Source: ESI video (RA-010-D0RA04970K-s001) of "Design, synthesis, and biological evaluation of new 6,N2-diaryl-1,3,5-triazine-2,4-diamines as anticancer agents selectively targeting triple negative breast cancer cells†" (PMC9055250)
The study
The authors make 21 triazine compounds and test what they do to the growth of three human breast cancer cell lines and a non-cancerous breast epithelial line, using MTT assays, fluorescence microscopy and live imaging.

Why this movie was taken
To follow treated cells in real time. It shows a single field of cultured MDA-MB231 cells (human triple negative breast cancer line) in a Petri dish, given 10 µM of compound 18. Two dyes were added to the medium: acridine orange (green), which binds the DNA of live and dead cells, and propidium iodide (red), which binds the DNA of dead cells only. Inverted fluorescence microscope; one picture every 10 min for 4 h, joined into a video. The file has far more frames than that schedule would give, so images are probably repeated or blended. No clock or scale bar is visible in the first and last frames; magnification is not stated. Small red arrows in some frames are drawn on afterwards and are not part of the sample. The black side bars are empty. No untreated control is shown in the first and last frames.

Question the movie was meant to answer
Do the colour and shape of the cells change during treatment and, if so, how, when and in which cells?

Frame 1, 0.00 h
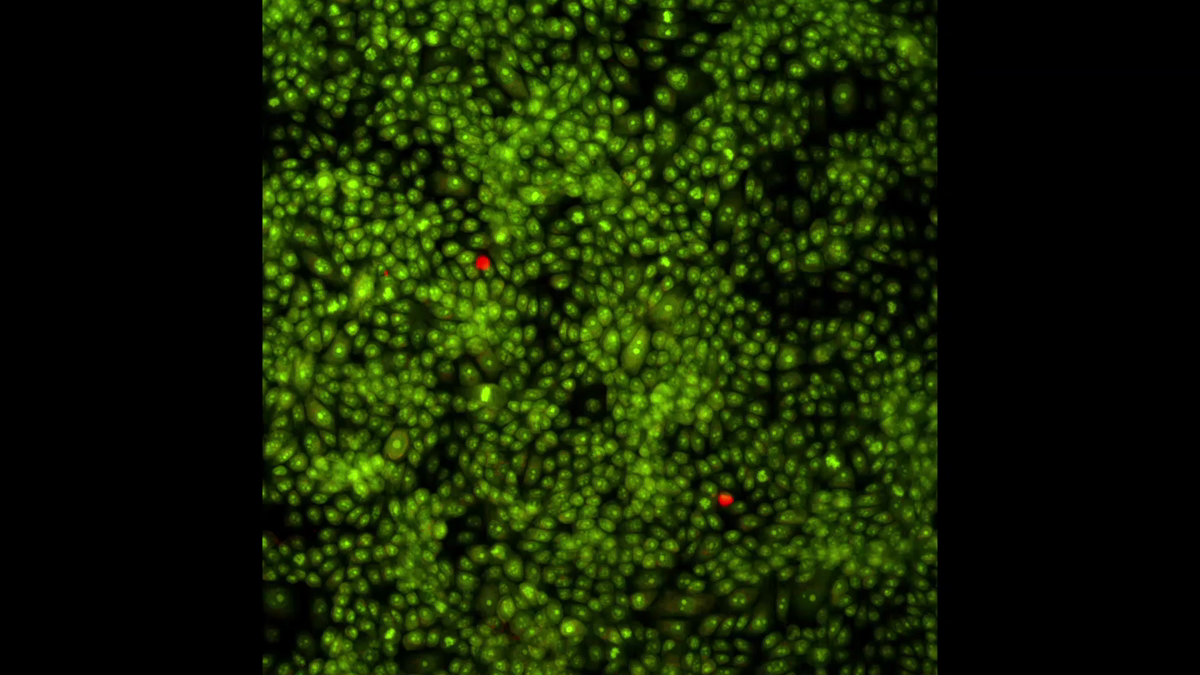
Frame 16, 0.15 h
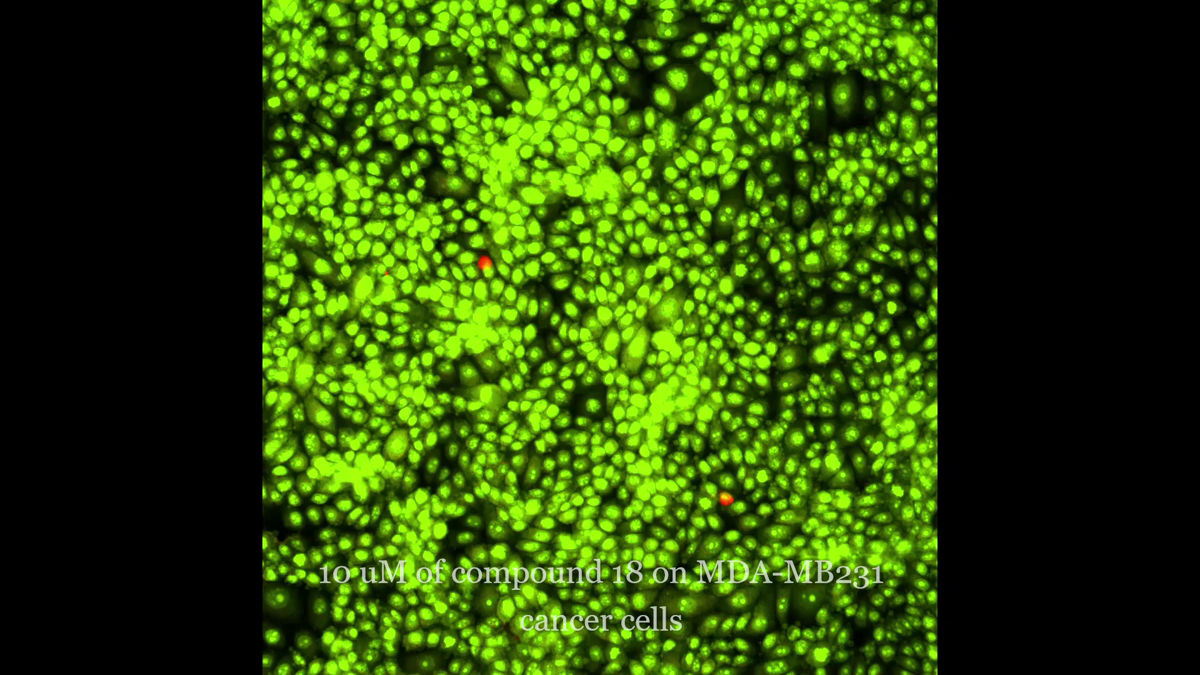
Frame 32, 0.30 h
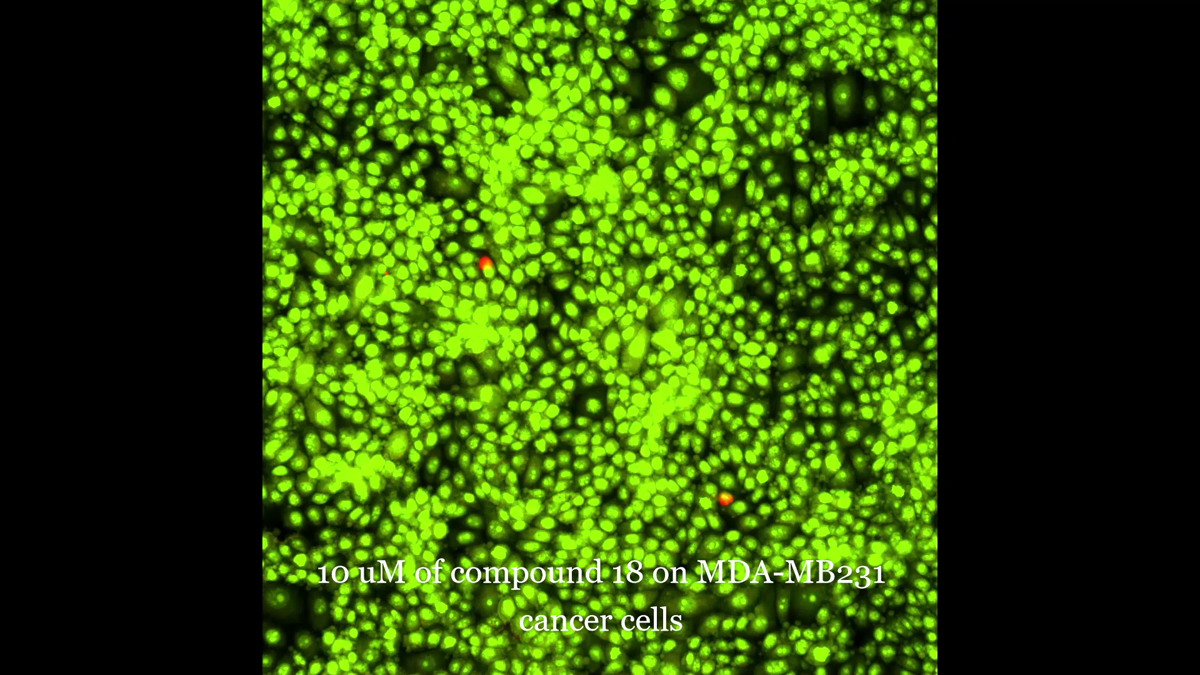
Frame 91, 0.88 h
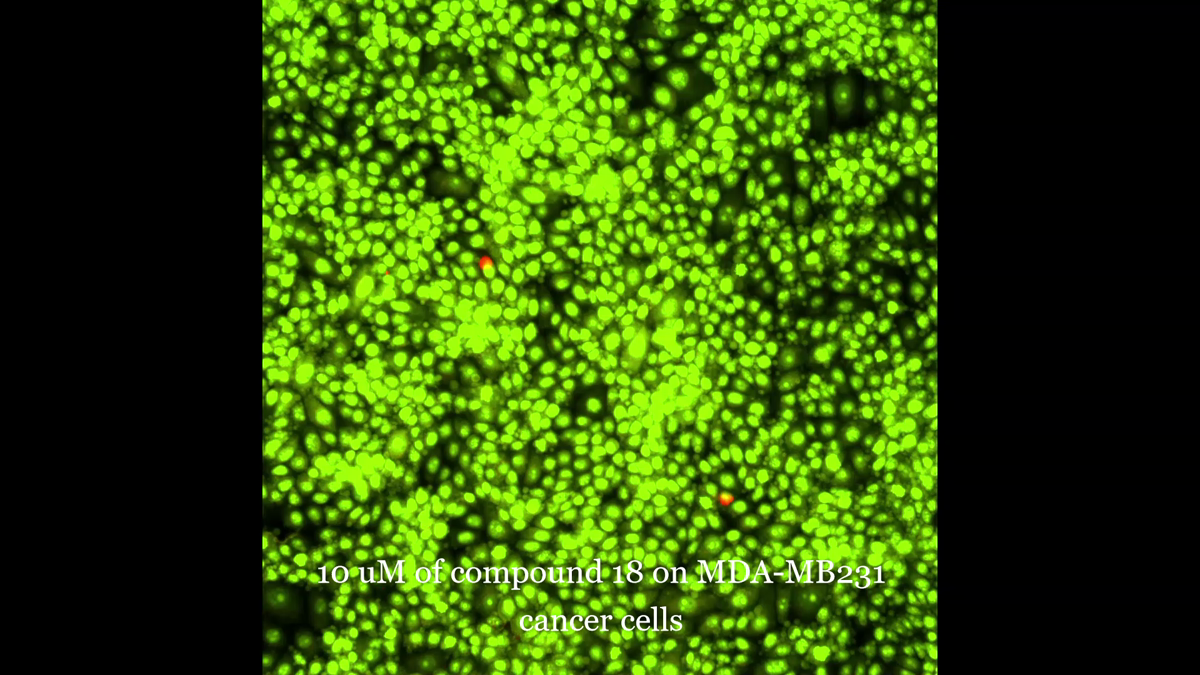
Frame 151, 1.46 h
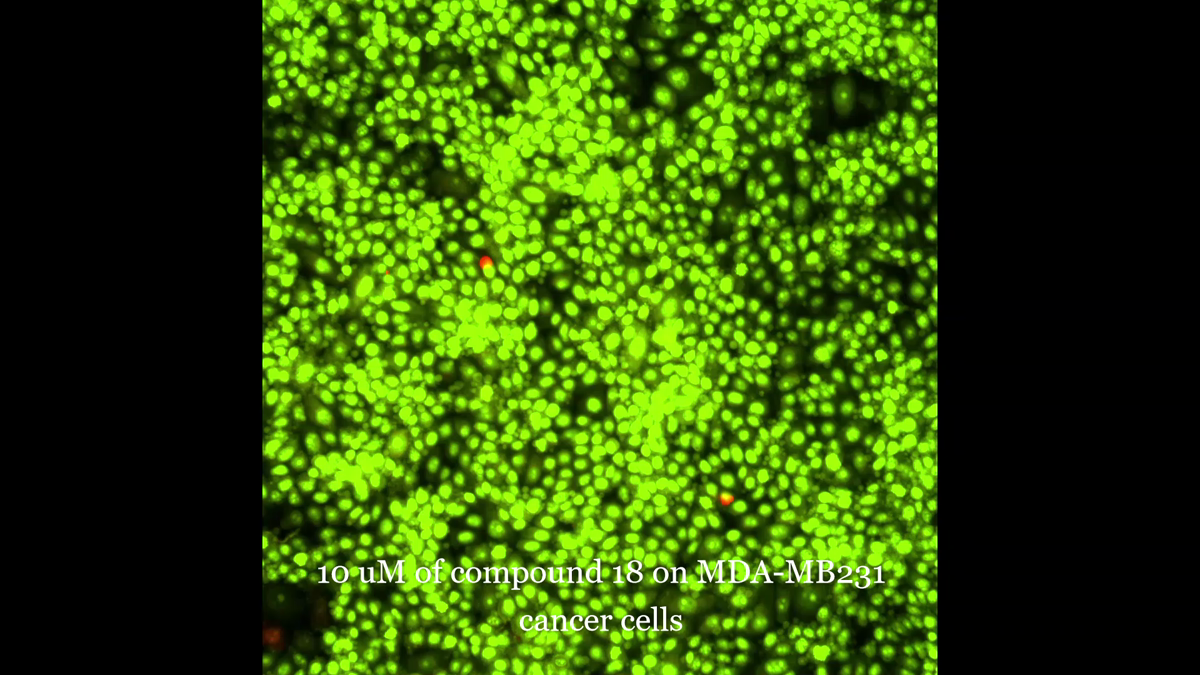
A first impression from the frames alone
Condensed-chromatin cells stay mainly acridine orange positive beside neighbours that have already leaked. Seen: several of these cells can be followed from the early pictures. At 4.00 h they are still among the least propidium iodide labelled, including one just below the thinned right-hand area whose neighbours are clearly labelled. Most leaking nuclei are smooth and round. Inference: mitotic or arrested cells may resist this membrane failure, for example through a stiffer cortex, rounded shape, less exposed surface or different uptake. Dense chromatin also binds more acridine orange, which could bias the dye ratio, so propidium iodide alone must be measured. The background asks which cells change; this points to cell-cycle state as a possible determinant.

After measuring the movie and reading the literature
Cells with division-like chromosomes take up death dye later
In one dish where nearly all cells slowly take up a dead-cell dye over about four hours, 21 of 22 cells that already had condensed, division-like chromosomes in the first picture took it up later than their close neighbours, typically by 30-50 minutes, although most had begun to fill by the end.

Almost every cell in this field goes from excluding propidium iodide (PI) to admitting it. The first reader thought cells with condensed chromosomes hold out longer. They do, but only for a while, and why is open. No mitotic marker, non-DNA leak dye, dye-only control or second field exists to settle identity or cause.

The movie holds 28 real exposures with negligible drift. Green pixels carry a fixed red share, so subtracting it recovers an approximate PI signal; it lights up the two cells already dead at the start and is near zero elsewhere.

I picked 22 condensed figures from the first picture only. PI onset came later than in the surrounding cells in 21 of 22 and earlier in none, by 3-5 exposures, or 30-50 minutes. At the end 20 of 22 held less PI than the local median, and raw red agreed in 19 of 22. A second choice from shuffled first-frame crops gave 18 of 18 later, while 113 equally bright nuclei that I did not pick showed no delay. The two sets overlap by 16 cells and share one reader. Nine less certain figures showed a weaker effect (PI lower in 5 of 9), and an automatic sharpness score found little.

Brightness and crowding do not explain it. The strongest rival is that acridine orange on dense chromatin keeps PI off while the membrane leaks on time. Against that, the cytoplasm around the chromosomes is also PI-poor in 16-18 of 21 cells compared with equally spaced controls, and acridine-orange-matched controls carry more PI. For it, the deficit is strongest at the chromatin, and blur could spread it outward. I put later membrane failure at about 0.6. Stiffness, rounding and surface area are untested.

The insult is unknown too: acridine orange with blue light can kill cells.

The paper does not report this. It reads condensation and green-to-red change as apoptosis, and its one cell-staining figure has no time course. At least three cells its late arrows mark were already condensed in the first image.

The nearest paper opened found that photodynamic killing varies with cell-cycle phase but could not judge mitosis. Ten searches found no report of delayed PI entry in mitotic cells, within openly licensed titles and abstracts.

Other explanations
1) AO packed on condensed chromatin blocks or outcompetes PI while the membrane leaks on time. For: AO is about 1.6x higher; deficit largest at the chromatin and falls with radius. Against: low PI also in the surrounding cytoplasm in 16-18 of 21; AO-matched controls at the same exposure carry 12-16 units more PI (15 and 18 testable cells); AO loss is itself late in 20/22; the lag from AO loss to PI entry is not longer in condensed cells (0-2 exposures vs 0-4), but clipping and different starting AO make both AO timings weak. Likelihood 0.25 as main cause.
2) Out-of-focus rounded cells look PI-poor. For: the deficit persists weakly to 9 px. Against: green contrast stays above controls at each exposure tested, lobes stay resolved. 0.08.
3) Condensed figures are early apoptotic with membranes still intact, as the authors would read them. Against: present in the first image as plates and rosettes, and they keep their form. No marker. 0.10.
4) Colour-ratio or clipping artefact. Against: raw red lower in 19/22 and 14/18. 0.04.
5) Crowding or patchiness. Against: neighbour-matched design and radius sweep. 0.03.
6) Selection bias. Against: frame-1-only choice and shuffled crops; not fully independent, same reader. 0.05.
(Rivals overlap; figures are rough.)

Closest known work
Nearest opened: PMC2009795 (passages). Same: sensitivity of human cells to photosensitiser plus light varies with cell-cycle phase, membrane damage suspected. Differs: haematoporphyrin, colony survival, and it states that no conclusion about mitosis can be drawn. Left as new: a same-field delay in PI entry in mitotic-like cells.
PMC5658329 (opened, passages): AO plus blue light kills bladder cells with necrotic and apoptotic features; a plausible cause of the field-wide leak, no mitotic comparison in the passages read.
PMC8718804 (opened, passages): blue light affects motility; mitotic delay a poor readout; no dye entry by phase in the passages read.
Not opened, abstract openings only: PMC2062939 (cell-cycle phase and ALA phototoxicity); PMC10620154 (light prolongs mitosis); PMC12868620 (cell-size-dependent permeabilisation by nanosecond pulses); PMC9415608 (trimethoxyphenyl anilino-heterocycles inhibit tubulin; a lead for compound 18, untested).
Ten searches found no report of delayed PI entry in mitotic cells; they cover titles and abstracts of the open library only.

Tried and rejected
Ratio artefact: unmixing factor varied 0-0.7, rank stays 0.13-0.32. Crowding: neighbour matching, low-density controls (+2), radius sweep. AO brightness: 178 bright controls and AO-matched controls, 113 unpicked bright nuclei. Chance: 20,000 draws of 22 controls never went below a median residual of -12 against -28; this treats cells as independent. Spacing bias in the cytoplasm test: repeated with spacing-matched controls, deficit kept. Automatic sharpness selection: weak result, because it also collects piled-up nuclei. Not run because impossible with these data: mitotic marker, non-DNA leak dye, dye-only control, replicate. 'Stay mainly acridine orange positive' is too strong: these cells lose AO and take up PI by the end.

